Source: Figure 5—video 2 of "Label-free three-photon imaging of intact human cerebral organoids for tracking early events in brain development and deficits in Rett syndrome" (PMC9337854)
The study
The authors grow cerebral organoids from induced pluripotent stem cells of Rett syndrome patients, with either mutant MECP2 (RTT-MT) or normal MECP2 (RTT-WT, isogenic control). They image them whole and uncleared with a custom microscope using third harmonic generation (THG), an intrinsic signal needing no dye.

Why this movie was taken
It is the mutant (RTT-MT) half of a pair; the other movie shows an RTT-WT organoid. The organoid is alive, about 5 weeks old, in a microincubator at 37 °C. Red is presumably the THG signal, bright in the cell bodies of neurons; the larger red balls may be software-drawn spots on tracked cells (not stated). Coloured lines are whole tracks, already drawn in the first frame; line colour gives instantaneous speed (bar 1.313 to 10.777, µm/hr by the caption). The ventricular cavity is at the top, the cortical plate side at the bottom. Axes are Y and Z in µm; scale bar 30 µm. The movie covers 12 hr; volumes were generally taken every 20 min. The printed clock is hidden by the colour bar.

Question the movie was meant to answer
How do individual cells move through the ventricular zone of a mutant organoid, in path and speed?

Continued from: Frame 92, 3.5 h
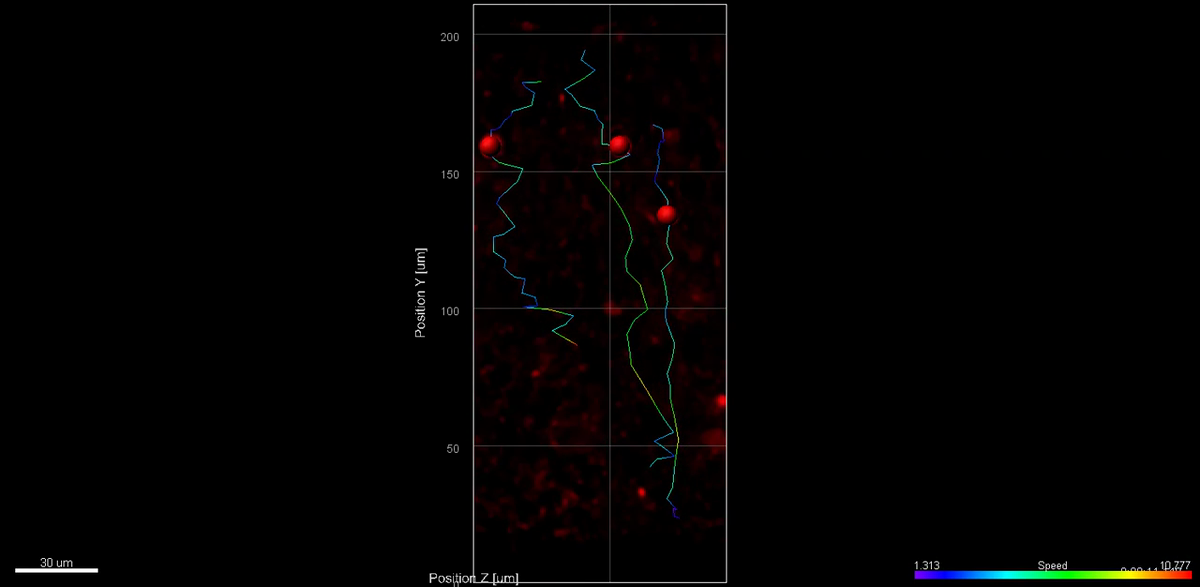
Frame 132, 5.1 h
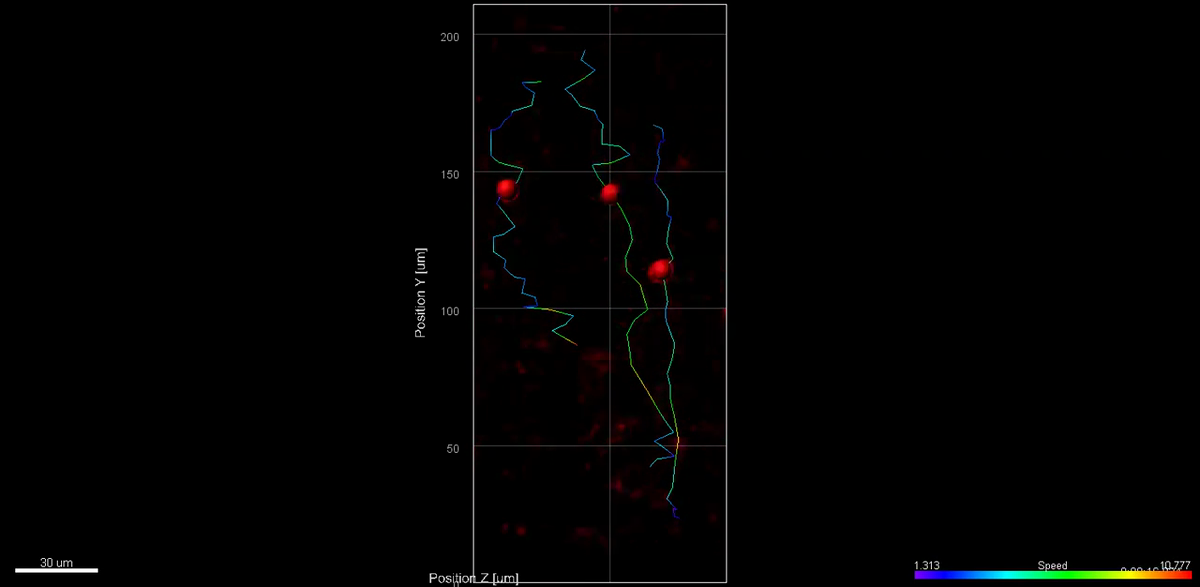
The straighter traveller begins the most sustained advance so far: it pauses near its previous position, then gains about 5 µm toward the cortical plate in each of four successive imaging steps. Such an even run looks more like continuous gliding along a radial route than the stop-and-go saltatory movement I emphasised, although pulls shorter than the imaging interval would be averaged out.

The middle cell moves about 4 µm farther sideways, then swings back about 14 µm over two steps with little plateward gain. It then heads diagonally plateward with steps of about 5 and then 8 µm. The winding cell moves about 12 µm toward it, then partly back, while advancing steadily. These opposing excursions exclude uniform drift; probably the cells probe laterally or local tissue deforms.

THG rims around the markers at several intermediate steps suggest that the tracks follow real cell bodies. Background THG then fades broadly, probably through imaging, and no guiding fibres are visible.

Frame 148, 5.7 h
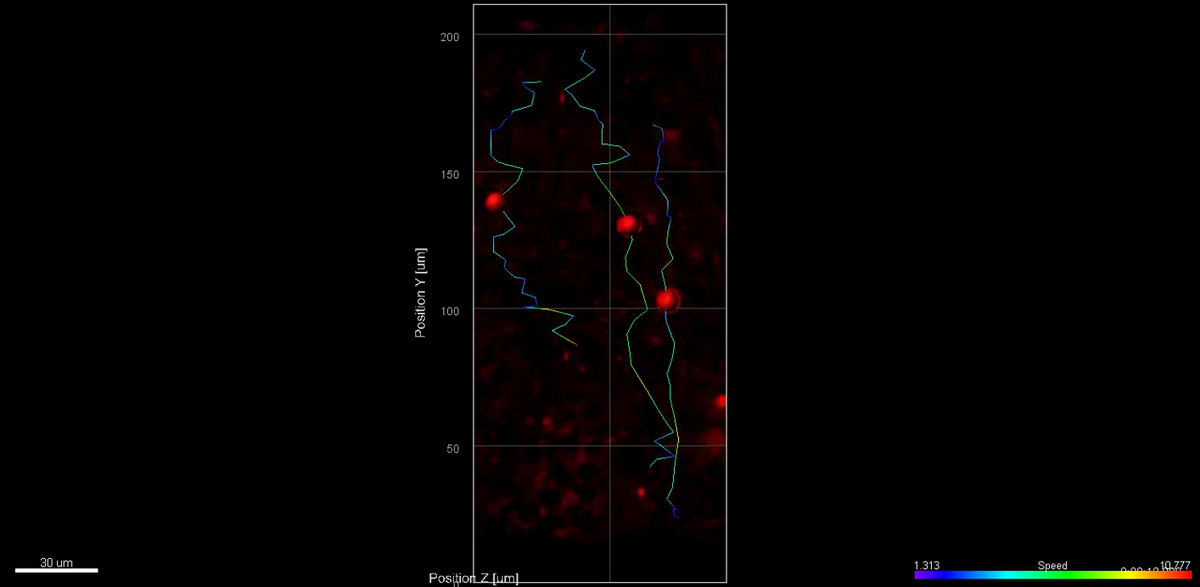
The middle cell and straighter traveller now move toward the cortical plate at nearly the same pace, each gaining about 5–6 µm in both of two imaging steps. Before that, all three cells and the background stay identical, so this is a repeated time point rather than a pause. The straighter traveller thus extends its even run, again favouring near-continuous gliding over stop-and-go movement at this time resolution. The middle cell keeps its steady diagonal, consistent with having left its lateral search for a guided route, though no fibre is visible.

The winding cell gains only 2–3 µm per step and slips about 4 µm sideways in total, away from the others. Shared tissue shift could therefore supply at most about half of the faster cells' advance, leaving active migration or local pushing to explain the rest.

A THG rim accompanies the straighter traveller's marker at both steps, strengthening the case that one real cell body is followed. Bright bodies appearing nearer the plate cannot be linked to migrating cells.

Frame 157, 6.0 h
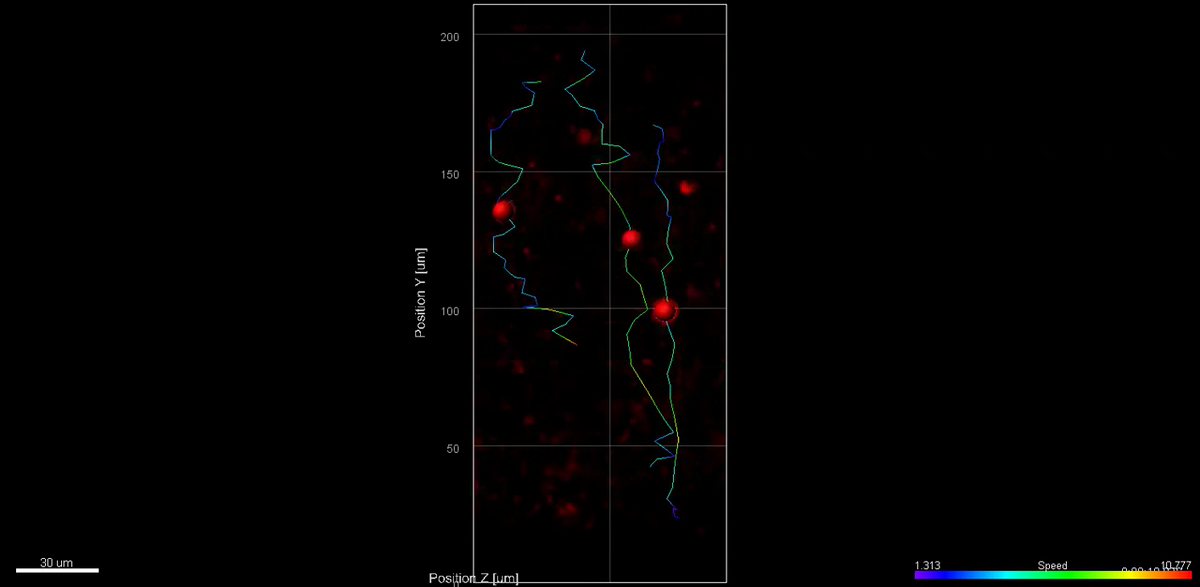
All three cells keep advancing toward the cortical plate after one repeated time point, but the winding cell reverses its sideways drift. It swings about 3 µm back toward the others while gaining about 3 µm plateward. Having slipped away over its previous two steps, it still follows a zigzag, as expected from lateral probing or shoving by neighbouring cells, although depth error could produce part of a shift this small.

The middle cell gains about 5 µm with only 1–2 µm sideways, so its course is becoming more radial. The straighter traveller slows slightly, to about 4 µm. Its run therefore continues without a true pause, which still favours near-continuous gliding at this sampling rate. A THG rim now surrounds most of its marker, supporting a real cell body there; THG arises at optical interfaces such as cell boundaries.

The bright bodies near the plate vanish and others appear behind the tracked cells in one step, too abruptly to be read as migration.

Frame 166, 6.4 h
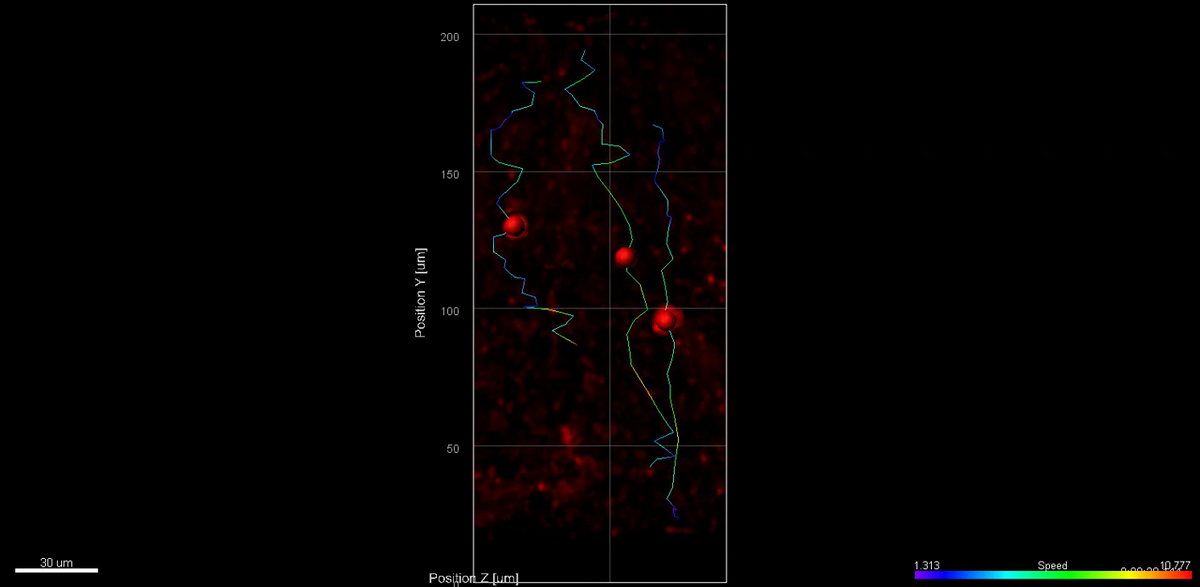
The winding cell makes one of its larger advances, 5–6 µm toward the cortical plate, while swinging about 4 µm toward the middle cell in a single imaging step. Its weak gains beforehand make this a slow-then-fast pattern, as expected if the nucleus is pulled forward intermittently, though its zigzag still fits lateral probing or shoving by neighbours.

The middle cell gains about 6–7 µm and shifts back 2–3 µm, so its course stays mainly radial. The straighter traveller gains about 3–4 µm, the same as in its previous step, without a pause. It still looks like near-continuous gliding, and because it holds its pace as the other two speed up, uniform tissue drift cannot explain the pattern.

Offset THG rims around the winding and straighter cells support real bodies there, but could include neighbours. THG brightens across the wall and is denser toward the plate, but the bodies repeat the arrangement of 1.9 h, so this need not report where neurons lie now. No guiding fibre is visible.

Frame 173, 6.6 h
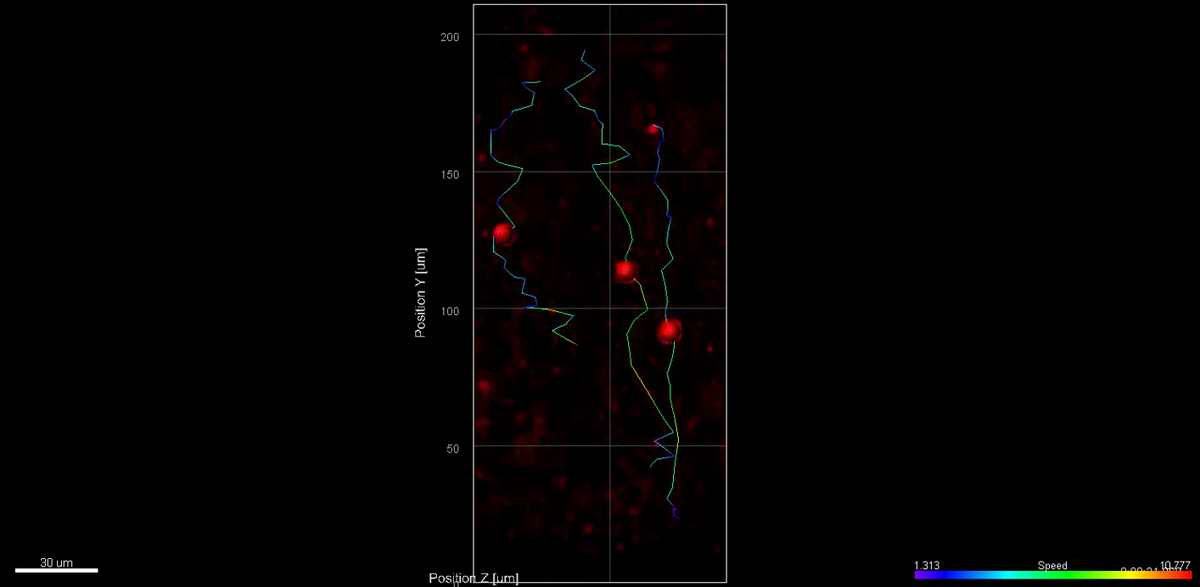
The winding cell again fails to hold its course, swinging about 4 µm away from the middle cell and almost cancelling its previous sideways step, while its plateward gain falls from 5–6 to about 3 µm. A lunge followed by a slower step fits intermittent nuclear pulling, but the reversal still favours lateral probing or shoving by neighbours, with some depth error possible.

The middle cell gains about 5 µm almost straight plateward, consistent with a radial route. The straighter traveller gains about 4 µm, slightly more than in its last two steps, which is small variation in a steady glide. Shared drift could contribute to these similar advances.

THG rims now border all three markers, supporting a real body at each, including the middle cell. A compact body reappears almost where the straighter traveller's track began, together with the whole arrangement of bodies seen at 0.0, 2.2 and 4.4 h. It is therefore probably that cell's own starting image redisplayed, not a resident cell, and the change in surrounding THG says nothing about neuron density.

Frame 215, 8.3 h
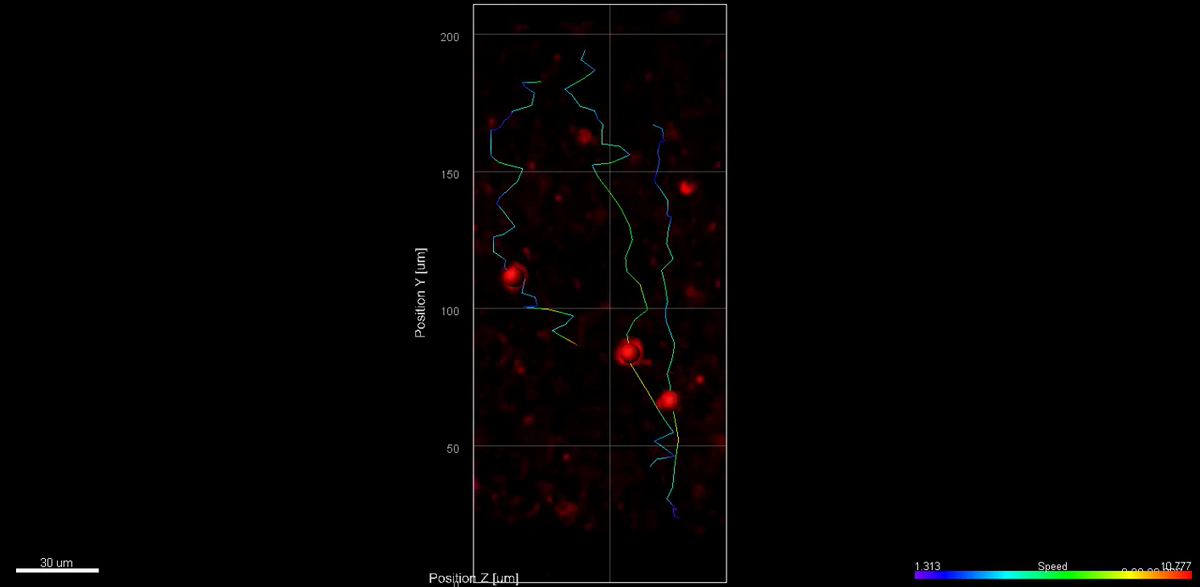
After one repeated time point, the cells show three different styles of travel toward the cortical plate over five imaging steps. The middle cell covers about 30 µm, lunging about 9 µm in one step, slowing to about 4, then recovering to 5 and 7. It also bows about 8 µm sideways and back. The speed changes fit bursts of nuclear pulling, while the detour could be a passage around neighbours or a switch of guide.

The straighter traveller gains about 25 µm at a steady 4–6 µm per step, extending its near-continuous glide. The winding cell nearly stalls while slipping sideways, then gains 3–5 µm per step as it angles back, about 16 µm in all. A uniform tissue shift cannot produce such unequal progress, so active migration or local pushing must contribute. Movement along X is hidden in this view.

THG rims stay beside the markers, clearest now around the middle and winding cells, although the surrounding bodies keep cycling through arrangements already seen. The rims thus move with the tracked cells while the surroundings do not, which supports a real body at each marker.

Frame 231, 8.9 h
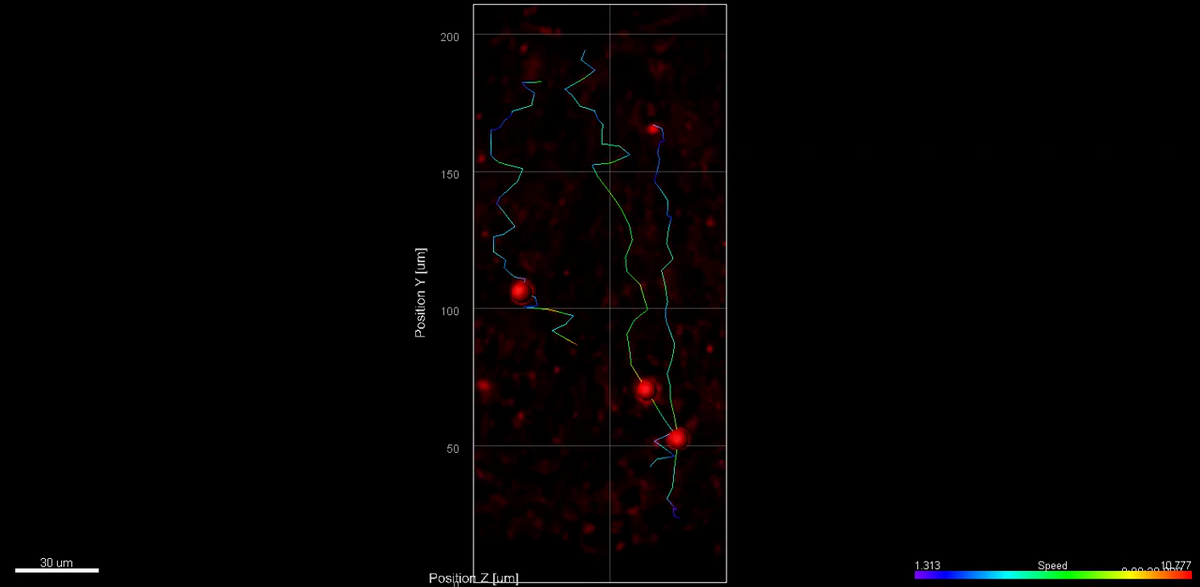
All three cells speed up toward the cortical plate over two imaging steps, separated by repeated time points. The middle cell gains about 4 µm, then lunges 9–10 µm plateward and 6 µm sideways; the straighter traveller gains about 6, then 8 µm. The winding cell gains only about 1 µm while slipping about 4 µm toward the middle cell, then gains about 5 µm while swinging slightly back.

A lunge like the middle cell's fits a burst of nuclear pulling. But because all three accelerate together, a shared tissue shift could add a few micrometres to the second step. The straighter traveller's unusually large gain may include this, so its glide need not have changed.

The middle cell heads toward the place the straighter traveller now occupies, perhaps following a common guide, though X is hidden and no fibre is visible.

A compact THG body is shown again at the straighter track's start, along with the rest of the first time point's surrounding bodies, so it is probably that cell's own starting image and not a resident cell.

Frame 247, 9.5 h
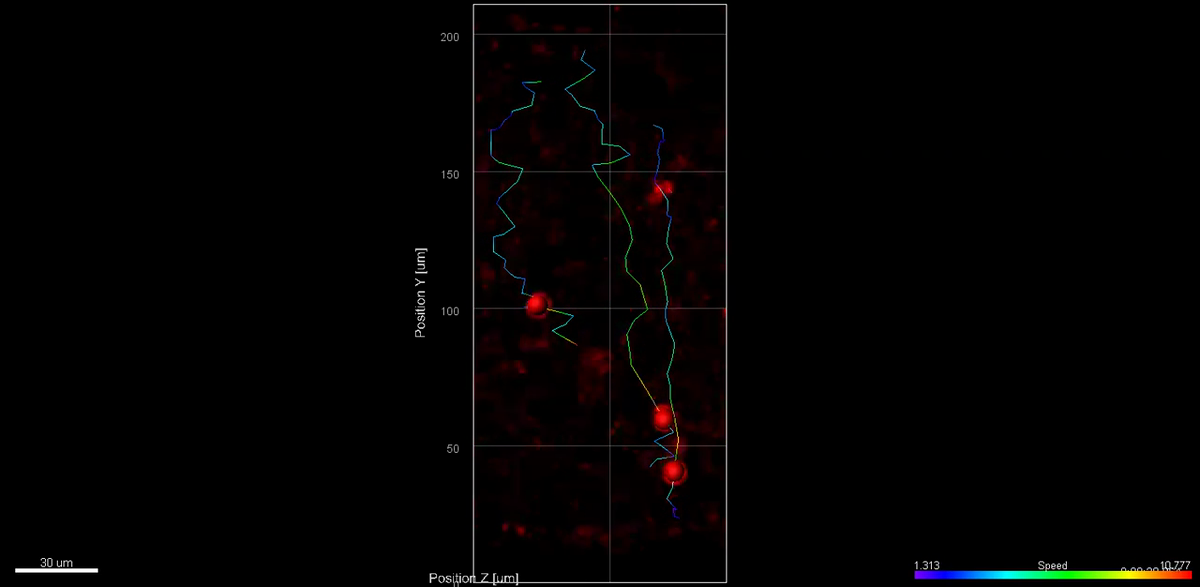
The two leading cells make another large advance toward the cortical plate, then slow. In the first step the straighter traveller gains about 9 µm and the middle cell about 7 µm, while the winding cell gains only 1–2 µm and swings about 5 µm sideways. Tissue shift alone cannot explain that contrast, so the earlier acceleration of the leaders was probably not just drift. The straighter traveller's second large step also weakens my claim that its glide need not have changed; a burst of nuclear pulling now fits better. In the second step all three gain about 3 µm, which could include shared shift.

The middle cell has closed to about 4 µm sideways of the straighter traveller's line, consistent with a common guide, though X is hidden.

THG rims persist around the markers. A body 22–24 µm plateward of the straighter track's start is the one already shown there at 0.3, 4.8 and 7.2 h, so it is no new arrival. In the second step a two-lobed body takes its place; lobes alone do not show division.

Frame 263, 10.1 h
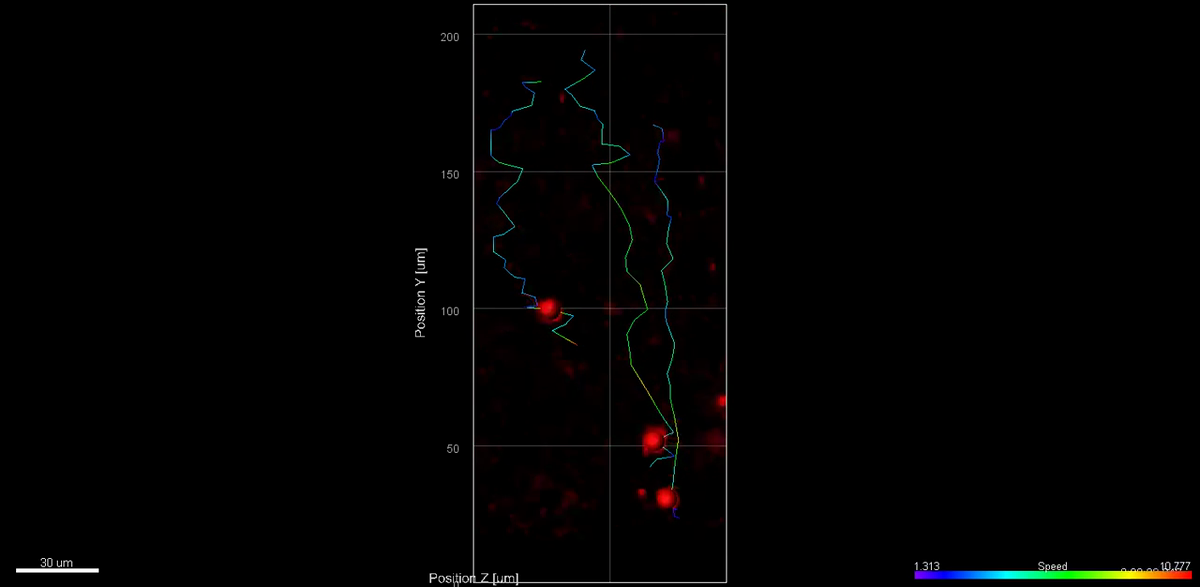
The middle cell reaches the straighter traveller's route, then leaves it. After repeated time points it gains about 5 µm toward the cortical plate and steps 3–4 µm sideways onto that line, then gains about 3 µm while swinging back about 7 µm. Such a prompt reversal weakens my suggestion of a shared guide; the cell more likely probes laterally or is pushed by neighbours, unless depth error accounts for much of it.

The winding cell makes the clearest lateral excursion, about 5 µm away from the others and then 10 µm back, for only 1–2 µm of plateward gain. It remains motile, or is jostled, without progressing. The straighter traveller gains about 6 then 4 µm with little sideways shift, consistent with continued radial migration, perhaps slowing as it nears the plate.

THG rims persist around all three markers as the background dims. The two-lobed body gives way to the compact body shown there at 1.0 and 5.5 h, leaving no evidence of division. A small body beside the straighter cell was shown in the same place at 1.3, 3.5, 5.7 and 8.2 h, before that cell came near, so it is neither a daughter nor an arrival.

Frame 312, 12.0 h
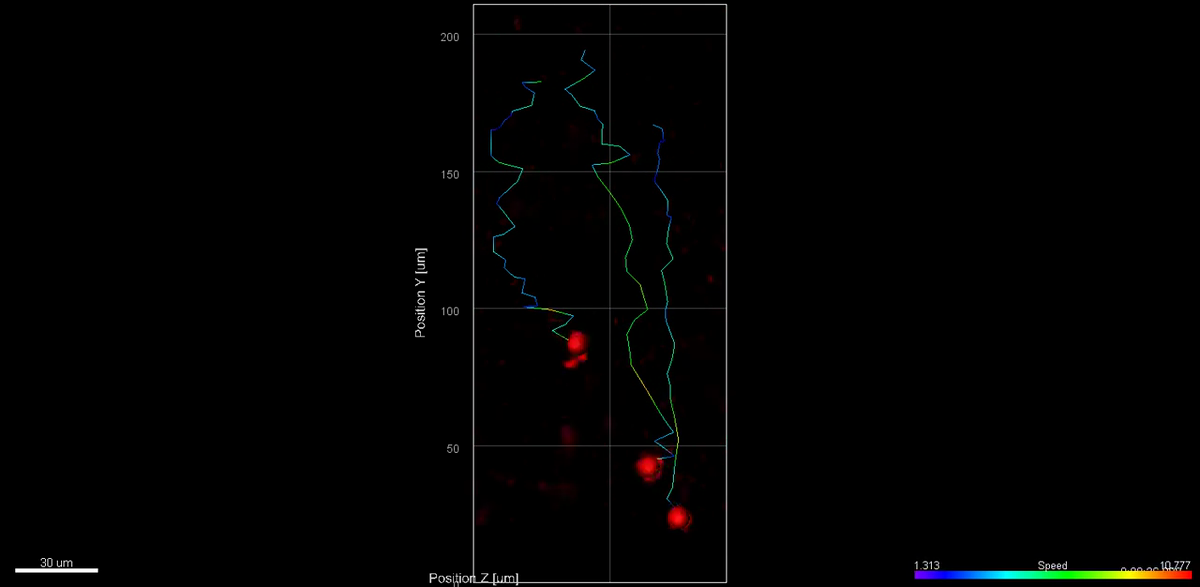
The straighter traveller has nearly stopped while the winding cell keeps advancing. Apart from two repeated time points, the straighter cell gains about 4 µm toward the cortical plate, pauses, gains 2–3 µm, then almost stops. Because the other two gain ground in that last step, it is not tissue-wide stillness; the cell may be nearing its destination or simply pausing between nuclear pulls.

The winding cell zigzags sideways by up to 9 µm yet gains about 12 µm, ending with a fast step, so my picture of motility without progress described only a temporary stall. The middle cell swings onto the straighter cell's former line and off again while gaining about 9 µm, further weakening the shared-guide idea and favouring lateral probing or pushing.

THG fragments just plateward of the winding cell appear in one step, so they cannot be called a leading process or division.

Overall, two cells covered about 145–150 µm plateward and the winding cell about 95. Paths and pace clearly vary, but linking that to mutant MECP2 requires the control.

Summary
Newborn neurons leave the ventricular zone for the cortical plate, usually along radial glial fibres, by repeatedly pulling the nucleus forward. The three tracked cells are probably such neurons, but progenitor nuclei moving away from the cavity cannot be excluded.

From 0 to about 3 h the cells made small plateward gains with lateral steps and pauses. At 3.5 h the middle cell detoured sideways while the other two advanced. From about 3.5 h the straighter traveller ran steadily, apart from one pause, and the middle cell followed from about 5 h with longer, less regular steps. The winding cell kept zigzagging, alternating stalls with advances. The leaders made their largest steps around 9 h. By 12 h the straighter cell had nearly stopped, while the middle cell had resumed lateral swings and the winding cell was advancing. Net plateward travel was about 144 (straighter), 153 (middle) and 96 µm (winding). Unequal progress and opposing reversals rule out uniform tissue drift as the whole explanation. No fibre or leading process was resolved.

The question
The movie answers for path and relative pace. In this mutant organoid all three cells moved toward the cortical plate, but by different routes: one nearly straight (0.0, 6.6 and 12.0 h), one with an early detour and late swings (3.5 and 12.0 h), and one winding (1.6 to 12.0 h). Net distance was about 0.90, 0.71 and 0.56 of path length in this view. Net plateward rates over 12 h are about 12, 13 and 8 µm/hr. Typical plateward steps were 2–6 µm, the largest 9–10 µm. The printed speeds fit µm per imaging step better than µm/hr. In the companion control movie, three cells travelled about 250–325 µm in 12 hr with ratios of 0.95–0.97. The difference agrees with the slower, more tortuous mutant migration reported for this study in a review [PMC10948410], but three cells per organoid, hidden X movement and depth error prevent attributing it to MECP2 from these movies alone.

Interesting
1. The middle cell wandered, then made a long plateward run, which could mean it acquired a radial guide. Confidence is low to moderate, because its route wavered and X is hidden. Sparse membrane labelling of neurons and radial glia would show whether contact precedes the run.

2. The winding cell kept reversing sideways yet still progressed. It could be probing with several processes or being shoved by neighbours. The reversals are fairly sure; their cause is not. Tracking neighbouring nuclei in 3D, with mild actomyosin inhibition in sparse cells, could separate these, and SOX2/DCX staining would give cell identity.

3. The surrounding bodies recur in largely the same arrangement every seventh imaging step, about every 2.2 h (for example 0.0, 2.2, 4.4, 6.6 and 8.9 h), until about 10 h; the control's surroundings do not. This is most likely redisplay of about seven volumes, so untracked bodies cannot report arrival, loss, division or tissue drift. The THG rims are different: they move with the markers and are absent from the same places when the cells are elsewhere, which supports real tracked bodies. Confidence in the recurrence is high, in its cause moderate; comparing the raw volumes would settle it.

